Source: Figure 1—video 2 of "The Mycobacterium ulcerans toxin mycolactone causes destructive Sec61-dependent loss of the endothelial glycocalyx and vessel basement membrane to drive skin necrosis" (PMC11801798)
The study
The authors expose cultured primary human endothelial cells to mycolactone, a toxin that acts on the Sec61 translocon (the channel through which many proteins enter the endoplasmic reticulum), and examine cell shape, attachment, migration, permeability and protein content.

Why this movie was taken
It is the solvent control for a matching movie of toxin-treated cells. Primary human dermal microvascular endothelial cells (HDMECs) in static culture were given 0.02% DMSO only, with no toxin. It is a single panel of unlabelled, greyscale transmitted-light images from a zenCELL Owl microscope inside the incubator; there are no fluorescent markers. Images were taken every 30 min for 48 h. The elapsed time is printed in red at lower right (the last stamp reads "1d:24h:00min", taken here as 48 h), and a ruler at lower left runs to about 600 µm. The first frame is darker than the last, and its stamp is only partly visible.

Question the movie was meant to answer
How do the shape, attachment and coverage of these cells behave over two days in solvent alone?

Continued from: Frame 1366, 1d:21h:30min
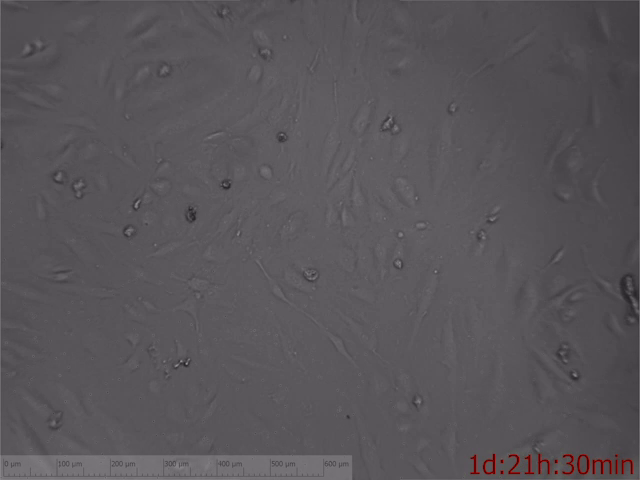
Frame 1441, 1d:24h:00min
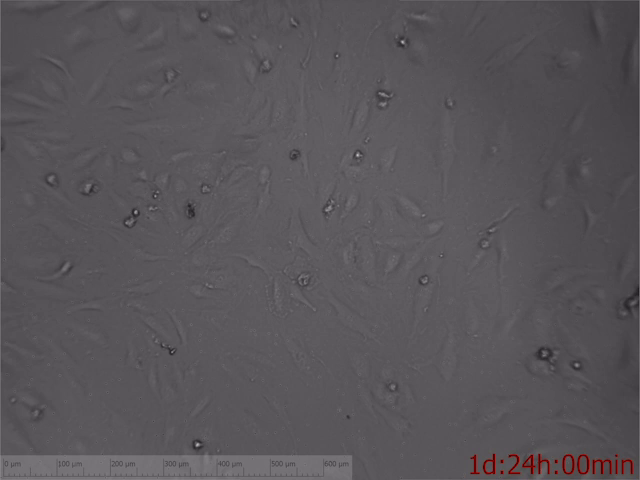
The endothelial cells finish two days in solvent mostly attached and spread, with single-cell death and division still running side by side. Three cells turn granular at 46 h, two above centre and one near the lower edge, and are compact, persistent bodies by 46.5–47 h, again apoptosis-like. A fourth, just above centre, turns granular at 47.5 h.

At right, a two-lobed body appears at 46.5 h. By 47 h two low, pale cells joined by a thin bridge lie at its site, and by 47.5 h they are separate slender spindles, so cytokinesis and respreading took about an hour. At lower right, the cluster stretches toward its separated neighbour at 46 h, then gathers into a dark body with paler granules, suggesting contraction of a carrying cell or another death.

The two refractile bodies right of centre draw to about 30 µm apart along one tapering cell, supporting shared carriage. Some gaps remain. The solvent baseline is therefore continual individual turnover and remodelling without general retraction; without untreated cells, these deaths cannot be attributed to DMSO.

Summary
Dermal microvascular endothelial cells hold their shape by balancing integrin adhesion against actomyosin tension, while making new adhesion and junction proteins, many through Sec61. In solvent alone, most cells stayed attached and spread for 48 h. Individuals cycled between compact and spread shapes, crawled, and lay in aligned spindles and fans. They also divided throughout: about twenty rounded or two-lobed bodies, usually lasting one or two samples, were followed by two smaller cells at the same site. The clearest pairs appear at 1.5, 5.5, 7.5, 10.5, 27.5, 38, 41 and 47 h, and daughters typically spread and part within about an hour.

From about 17 h, single cells turned granular and shrank into compact bodies, often within an hour, which fits apoptosis. These remains accumulated into the second day. Some moved 40–75 µm while a fixed spot stayed put, so living neighbours probably carried them; one coarse body came to lie inside a spread cell by 40 h. Division and death therefore ran together, with no clear net change in coverage.

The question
In solvent, the endothelial cells kept a mostly spread, elongated shape and stayed attached over two days, with no population-wide rounding, retraction or detachment; 5.5, 22.5, 37.5 and 48 h show this clearly. Individual cells changed shape, often reversibly, and some collapsed, so the most conspicuous compact bodies roughly doubled in number between the first and last 6 h. Cell texture covered roughly 87–92% of the central field at every time sampled from 2 to 48 h, so coverage neither rose nor fell clearly. In the matching toxin movie, cells drew out into thin spindles with wide bare spaces between them, and compact bodies became about three times as numerous by the end, although that field was sparser from the start.

This movie therefore answers shape and attachment clearly, and coverage in part: thin cells have little contrast, the edges are out of focus, the first frame is dark, and the field shifts early. It cannot separate DMSO effects from ordinary culture turnover.

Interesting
1. Single-cell death became conspicuous after 17 h, sometimes near earlier deaths (right of centre, 17–22.5 h). Culture stress, depleted medium, imaging or local death signals could contribute. I am fairly confident of death, but unsure of cause or clustering. Caspase-3/7 and membrane-integrity dyes, with untreated, medium-changed and non-imaged wells, would test this.

2. Neighbours probably carry and engulf remains. The coarse body stays inside a spread cell from 40 to at least 42.5 h, and two refractile bodies close from about 100 to 30 µm apart along one cell by 48 h. Endothelial cells are known to engulf apoptotic cells (PMC5712531). Confidence is moderate, as a body lying on top could look similar. Labelled apoptotic cells, a membrane marker, a pH-sensitive dye and confocal imaging would separate engulfment from surface carriage.

3. One broad, granular cell rounded from about 16.5 h, stayed so for some 3 h, and flattened by 20 h without visible daughters. The same cell, followed at every half hour, blebbed at 28 h and became the coarse body. Mitotic slippage, which leaves drug-arrested cells tetraploid and often unable to keep proliferating (PMC6274067), could link the two events, but reversible rounding of an already stressed cell is also possible. I am confident that it is one cell, but not of the cause. Histone and tubulin reporters imaged every few minutes would decide.

